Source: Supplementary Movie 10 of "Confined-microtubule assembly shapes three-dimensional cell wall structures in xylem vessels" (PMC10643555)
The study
The authors ask what the plant microtubule-associated proteins MAP70-5 and MAP70-1 do in Arabidopsis xylem vessel cells, using mutants, live imaging and assays with purified proteins.

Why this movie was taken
It belongs to an in vitro one-side tethering assay, with no cells. Taxol-stabilised microtubules made from pig brain tubulin are held at one end by a microbead fixed to the glass and coated with a rigor kinesin mutant; the other end is free. This allows one microtubule to be studied without contact with others. The chamber contains 1 µM recombinant 6xHis-GFP-MAP70-5. Red is X-rhodamine on the microtubule; no separate MAP70-5 channel is shown. Single panel, no control in this file. The frames do not label the bead or the tethered end. One frame every 100 ms, 100 frames, about 10 s; playback 20 frames/s. Scale bar (white) 5 µm.

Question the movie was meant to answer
How do the shape and position of a microtubule held at one end behave over time in the presence of MAP70-5?

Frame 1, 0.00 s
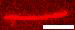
The system is a single microtubule acting as a microscopic cantilever: a hollow tubulin polymer held at one end by rigor kinesin, which grips the lattice without stepping, while the rest is free in solution. Taxol suppresses growth and shrinkage, so changes in shape should come from bending or swivelling rather than polymerisation. Water molecules continually buffet the filament and its own elasticity pulls it straight again, so the size of its fluctuations depends on its stiffness. With a persistence length of 1–5 mm, as reported for microtubules [PMC8866476], a 10 µm free length would give typical in-plane tip excursions of about 0.25–0.6 µm. Water's drag should let these relax over roughly 0.1–1 s, so 100 ms intervals may only just follow them. MAP70-5 bound along the lattice could change that stiffness; in xylem vessel cells, microtubule bending may influence where wall material is laid down.

At the start, the microtubule is about 10 µm long and gently bent: most of its length is nearly straight, then it curves away by roughly 0.7 µm toward one tip. That tip is dimmer and broader, so it is probably the free end, moving or slightly out of focus. A faint glow beside the shaft, about 1.3 µm in from the other end, may be the bead. One frame cannot separate a thermal bend from a fixed curve, and MAP70-5 binding is not shown.

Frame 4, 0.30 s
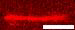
The microtubule has lost most of its bend, showing that the opening curve was largely elastic deformation rather than a fixed kink. Over 0.3 s the curved end swings back by roughly 0.7 µm, until it lies nearly in line with the shaft. Most of that, about 0.5 µm, happens between 0.10 and 0.20 s, when the outer part also smears as it moves during the exposure. The opposite end stays in place and the middle dips only slightly. Movement that grows toward one end is what a clamped filament should show, and it supports the earlier guess about which end is free. Because the curvature itself decreases, rigid swivelling at the tether cannot explain the change alone.

Probably the lattice's elastic energy pulls the tip back against water's drag, while thermal kicks add to or oppose it. Most of the return within one 0.1 s step is at the fast end of the expected range, so the free length may be shorter than the whole filament, but one swing cannot tell whether MAP70-5 has altered stiffness. The dim tip is probably blurred or out of focus, so it gives no evidence of depolymerisation.

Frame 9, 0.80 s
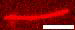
The microtubule bends again after straightening, as expected of an elastic filament driven by random molecular impacts rather than one settling at rest. For about 0.3 s the free end hovers near the shaft's line, with back-and-forth shifts of about 0.3–0.4 µm. It then swings away quickly, reaching roughly 1.1 µm by 0.80 s. The opposite end stays in place, further supporting it as the held end.

Only the third of the shaft nearest that end stays almost straight and still. Mid-length rises by about 0.2 µm, and the slope then steepens fairly evenly out toward the tip. A beam clamped only at its end and bent by a force at its tip would curve most near the clamp, so the kinesin-coated bead may grip a longer stretch, several bending modes may be combining, or the outer lattice may already carry some curve. A shorter free length would make this excursion more suggestive of a flexible lattice, but without a control it cannot be credited to MAP70-5, and brief flow could also contribute. The tip is now sharper and at full reach, supporting the view that its earlier dimness was not depolymerisation.

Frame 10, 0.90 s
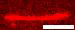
The microtubule recoils toward straight within a single 0.1 s frame, so the large bend at 0.80 s was a short-lived elastic deformation. Its free tip drops back by about 0.6 µm, leaving roughly 0.4–0.5 µm of deflection on the same side. The outer half flattens and mid-length sinks by about 0.2 µm while the held end stays in place, so the lattice is losing curvature rather than pivoting at the tether.

This return is about as fast as the first swing, most of which also fell within one frame. In other studies of microtubule cantilevers, drag-limited recovery slows steeply with length: roughly as its fourth power above 10 µm and as its square below that [PMC6076251]. A free part shorter than the whole filament should therefore relax quickly, which probably contributes here, though a thermal kick or a reversal of flow could add to the recoil. One such step cannot reveal the filament's stiffness or MAP70-5's effect on it.

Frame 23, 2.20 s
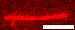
The microtubule keeps fluctuating elastically: its free end repeatedly bends and straightens while the held end stays in place. The tip falls into line with the shaft by 1.00 s and lies about 0.2 µm past the held end's level at 1.20 s, then swings out to about 0.4 µm by 1.30 s, some 0.6 µm in one frame. It is back near the line by 1.40 s, out to 0.3 µm by 1.50 s and straight again by 1.60 s, then wanders at roughly 0.2–0.5 µm off-line through 2.20 s. At 1.30 and 1.40 s the outer half dims and smears, probably because it moved during the exposure or left the focal plane; its sharp return rules out lasting shortening.

Random molecular impacts and elastic recoil can explain this wandering. Yet every clear bend goes to the same side: even at 1.20 s the lattice does not curve the other way, because the inner shaft slopes down with the tip. The lattice may therefore have a slight resting curve, or weak flow or the tether may bias it. That qualifies the earlier rejection of a fixed curve: a small permanent bend could lie beneath the elastic motion. With so few independent swings, chance remains possible, and MAP70-5's contribution remains untested.

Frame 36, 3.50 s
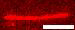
The microtubule keeps swinging elastically around what increasingly looks like a curved resting shape. Its free tip sits about 0.3–0.5 µm off the held end's level until 2.50 s, jumps to roughly 0.9 µm by 2.60 s and eases to about 0.6 µm by 2.80 s. It is nearly in line by 3.10 s, flicks back to about 0.9 µm by 3.30 s, then returns to about 0.4 µm by 3.50 s. The held end stays in place and the length is unchanged.

The tip does not cross to the other side here. Earlier notes treated straight as the resting state, but here straightness looks like one extreme of a range; over the movie so far the tip averages about 0.3 µm off-line, and the outer lattice always turns the same way relative to the inner shaft. A slight built-in lattice curve would explain this, though tether strain or steady flow could too. At 2.60 s mid-length rises with the tip, so the inner shaft is not all clamped. Swings within 0.2 s suit thermal forcing; MAP70-5's effect remains untested without a control.

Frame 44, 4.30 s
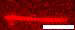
The free part of the microtubule goes through another elastic swing, then straightens further than at any other point in this interval. Measured from the level of the held end, its tip starts about 0.45 µm off, drops to about 0.25 µm by 3.80 s and rebounds to roughly 0.55 µm at 3.90–4.00 s. It then falls to about 0.2 µm at 4.10–4.20 s and lies about 0.3 µm beyond that level by 4.30 s. This last step, roughly 0.5 µm in 0.1 s, is probably elastic recoil boosted by a thermal kick.

Mid-length sinks by about 0.1 µm in the same step, and the outer half comes nearly into line with the tilted inner shaft. The tip has passed the held end's level, but the lattice shows no reverse bend in its outer part, so a one-sided resting curve remains possible. The faint patch about 1.3 µm in from the held end has not moved since the start and is probably the bead; if so, the grip lies somewhat inward of that end rather than at its very tip. MAP70-5's effect on stiffness is still unresolved.

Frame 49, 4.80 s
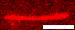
The microtubule makes its farthest excursion past the held end's level so far, then regains its usual curve in quick moves separated by pauses. At 4.40 s its free tip is about 0.45 µm beyond that level. The inner shaft has tilted with it, lying about 0.3 µm below the held end by mid-length, while the outer part runs almost level. The bend or swivel is therefore close to the tether, and the outer lattice still turns slightly the familiar way relative to the inner shaft. The tip recovers nearly all of this by 4.50 s, when the outer part is blurred, hovers near level until 4.70 s, then reaches about 0.35 µm on the familiar side by 4.80 s. The length is unchanged.

The curve that survives in the outer part at the extreme, and the return afterwards, support a built-in bend more than a lattice straight at rest, though thermal kicks, tether strain or flow could contribute. Mid-length moves by about 0.2–0.3 µm, far more than the held end's jitter, so the inner half is not clamped along its whole length. Nothing here isolates MAP70-5's contribution.

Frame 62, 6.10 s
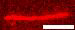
The microtubule keeps fluctuating around its bent shape, making one short visit to near-straightness. Its free tip climbs from about 0.35 to 0.6 µm off the held end's level by 5.00 s, stays near 0.5 µm to 5.30 s, then drops to 0.2 µm by 5.40 s and to that level at 5.50 s. It bends to roughly 0.5 µm by 5.70 s, falls back to 0.2 µm at 5.80 s and rebounds to about 0.7 µm by 5.90 s, then eases to about 0.5 µm by 6.10 s. The held end stays in place. The tip fades at 5.70 s and the outer part smears at 5.90 s, but full reach is back by 6.10 s, so this was probably motion or defocus rather than subunit loss.

The swings still centre on a bent shape, with the tip averaging about 0.3 µm off-line over the movie so far, strengthening the case for a curved resting shape or a steady bias. Stiffness should therefore be judged from scatter around that mean shape, not distance from straight. Because a cantilever's thermal variance grows with the cube of its free length, doubling the assumed free length raises the inferred stiffness eightfold. The uncertain clamp point thus limits any inference about MAP70-5.

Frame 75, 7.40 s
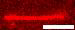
The microtubule goes through another elastic cycle, and its largest bend recruits more of its length. Its free tip moves from about 0.5 to roughly 0.9 µm off the held end's level by 6.50 s, and mid-length rises with it. As at 2.60 s, this suggests that the clamp does not hold the whole inner half. The tip falls to about 0.2 µm by 6.70–6.80 s, then bends back to roughly 0.5 µm by 7.20 s, still on the familiar side.

The filament is at full length at 7.30 s, but by 7.40 s its sharp part is nearly straight and looks about 0.6 µm shorter, with a faint haze around its tip. The tip probably moved during the exposure or left focus: losing that much in 0.1 s would be many times faster than typical microtubule shrinkage, even without taxol. Breakage is less likely given the haze, but only a return to full reach would exclude it. Such blur averages out fast motion, so it could make the filament seem stiffer, whatever MAP70-5 does.

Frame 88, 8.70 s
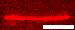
The microtubule is intact: its free tip is back at full reach by 7.50–7.60 s, excluding breakage or subunit loss as the cause of the earlier shortening. The end fades again at 7.80–8.00 s, cutting off at about the same point, so motion or defocus, sharpened by video compression, probably hides it.

The lattice keeps bending elastically. Its tip sits about 0.4–0.5 µm off the held end's level at 7.60–7.80 s, then drops to that level by 7.90 s, more than half a micrometre in one frame. It springs back to about 0.7 µm at 8.10–8.20 s, eases to 0.45–0.55 µm by 8.30–8.50 s and is nearly straight at full length by 8.70 s, while the held end has not moved. These swings still favour a curved resting shape or steady bias.

In other work, tau stiffens microtubules by about 1.3 to 2.5 times [PMC8287809], whereas MAP65-family proteins have been reported to make them more flexible, so lattice binding alone would not predict MAP70-5's effect. That needs the scatter compared with MAP70-5-free filaments of similar free length.

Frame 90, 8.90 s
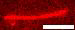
The microtubule is driven from near-straightness into one of its largest bends, and elastic recoil alone cannot account for it. Its free tip rises from about 0.1–0.2 µm off the held end's level to 0.5 µm by 8.80 s, then to roughly 1.1 µm by 8.90 s. A return to a curved resting shape could explain the first step. A filament this small has almost no inertia, however, so it should slow and stop near that shape, whereas the second step is larger and carries it well past. A run of thermal kicks probably pushed it there, though a brief flow could too.

Mid-length rises by about 0.2 µm, while the third of the shaft nearest the held end barely moves and the slope steepens steadily outward, matching the earlier large bends. This again places the effective clamp well inward of mid-length, with a stiff support at the held end. The direction is the familiar one, but MAP70-5's contribution remains unresolved.

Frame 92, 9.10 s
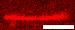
The microtubule recoils from its large bend, so that deformation was again elastic and short-lived. Its free tip falls from about 1.1 µm off the held end's level to 0.7–0.8 µm by 9.00 s, then to roughly 0.2 µm by 9.10 s. The held end stays in place and overall reach is unchanged. The lattice is then nearly straight except for a faint, broad upturn in the last micrometre or so, where motion during the exposure may be mixing positions.

Pure recoil against drag should slow as the filament nears rest. Here the second step is about twice the first and passes the average bent shape, about a third of a micrometre off-line, so thermal kicks probably helped. The bend also formed and vanished over similar times, about 0.2 s each way. Thermal equilibrium predicts such symmetry on average, but one cycle cannot establish it or exclude a changing flow. MAP70-5's contribution remains unresolved.

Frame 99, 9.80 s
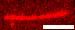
The microtubule finishes its recoil, blurs for several frames, then bends again and stays bent for at least three. Its free tip lies about 0.1 µm beyond the held end's level at 9.20 s without a clear reverse bend, and stays within about 0.25 µm of it through 9.50 s. From 9.20 to 9.40 s the outer third is dim and smeared, so it is probably moving within each exposure or tilting out of focus. The tip then jumps by more than half a micrometre in one frame, to about 0.7 µm on the familiar side at 9.60 s, and stays near 0.7–0.8 µm through 9.80 s with the end visible again, so the lattice has not shortened.

The hold of about 0.2 s is not exceptional: the bends after 2.60 s and around 6.50 s lasted about as long. Elsewhere the tip usually loses its position within 0.2–0.3 s, so repeated thermal kicks could sustain this by chance, though weak flow is possible. Mid-length rises slightly while the held end stays put, as in earlier bends, which again argues against a clamp along the whole inner half. The one-sided bias persists, but its cause, and MAP70-5's effect on stiffness, remain unresolved without a control.

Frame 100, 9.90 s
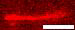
The microtubule appears to be leaving its bend as the movie ends, though its final shape cannot be read. Its outer third dims and spreads into a haze roughly 0.3–0.8 µm off the held end's level, and the last micrometre fades, while the held end and inner half stay nearly in place. The free lattice probably swept back toward straight during the exposure or tilted out of focus. Earlier fades of this kind reversed, so subunit loss is unlikely, but no later frame can confirm it here.

Over 10 s, this microtubule has behaved as an elastic cantilever: its held end is steady to within a few hundredths of a micrometre, and its free tip wanders through about 1.5 µm, returning repeatedly to a one-sided curve. Its position is only half remembered from one frame to the next and forgotten after 0.2–0.3 s, as expected of a heavily damped filament driven by thermal kicks. A built-in curve, tether strain or flow probably adds the bias. The filament is plainly not rigid at this scale with MAP70-5 in the chamber, but whether the protein softens or stiffens the lattice requires MAP70-5-free filaments of matched free length.

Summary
The microtubule works as a microscopic cantilever: rigor kinesin holds one end, water molecules buffet the free part, and lattice elasticity opposes bending while drag sets the pace. It began about 10 µm long and gently bent, and nearly straightened by 0.30 s, so much of that bend was elastic. Its free tip then swung repeatedly while the held end stayed put to within a few hundredths of a micrometre. Large bends of about 0.9–1.1 µm came at 0.80, 2.60, 3.30, 6.50 and 8.90 s, often forming or relaxing within 0.1–0.3 s; steps of half a micrometre in one frame were common. The swings centred on a one-sided curve about a third of a micrometre off-line. The tip passed the held end's level clearly only at 4.30–4.40 s, by about 0.3–0.45 µm, when the inner shaft tilted near the tether; dips elsewhere were 0.2 µm or less. A bend of about 0.7–0.8 µm held from 9.60 to 9.80 s, no longer than some earlier ones, before the outer part blurred at 9.90 s. Tip fades before the last one reversed, arguing against depolymerisation. Thermal forcing probably explains most of the motion, with a resting curve, tether strain or weak flow adding bias.

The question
This movie answers the descriptive question partly. With 1 µM MAP70-5 in the chamber, the microtubule stays anchored and keeps its length, while its free part bends and straightens over a tip range of about 1.5 µm, mostly to one side. Motion begins about 2.5–3 µm from the held end and grows steadily toward the tip. The frames at 0.00, 2.20, 4.80 and 8.90 s show the same held end with different free-end bends; the near-straight states at 0.30, 5.50 and 9.20 s show that these bends are reversible. The final frame is too blurred to locate the tip. Whether MAP70-5 changes stiffness is not answered: its binding is not shown, the free length is only estimated, and there is no MAP70-5-free comparison.

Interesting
1. The lattice favours one side. In every frame, even at 4.40 s, its outer part turns the same way relative to the inner shaft, by about 9° on average, and the mean curve continues to the tip. Steady flow should bend a cantilever mostly near its clamp, so a built-in curve is more likely, perhaps from lattice defects or uneven MAP70-5 binding. I am confident of the bias, moderately so of the built-in curve and unsure of its origin. Image GFP-MAP70-5 on the same filament, stop or reverse flow, and compare many filaments with and without the protein.

2. The kinesin bead probably grips more than the tip: a fixed glow, likely the bead, sits about 1.3 µm in from the held end, and motion begins just beyond it. That leaves about 7 µm free. With a tip scatter of about 0.26 µm, growth of the variance along the shaft gives a persistence length of roughly 1–2.5 mm, within the 1–5 mm reported for microtubules [PMC8866476]. This is one filament with about 30–40 independent positions, so the number cannot show softening or stiffening. Label the bead and analyse bending modes in matched controls.

3. The tip loses its position within 0.2–0.3 s, close to the frame interval, so each exposure averages out some motion and makes the filament look stiffer. The outer part also fades and recovers, so it may fluctuate out of plane. Confidence is moderate; compression contributes. Shorter exposures, uncompressed data and three-dimensional tracking would test it.

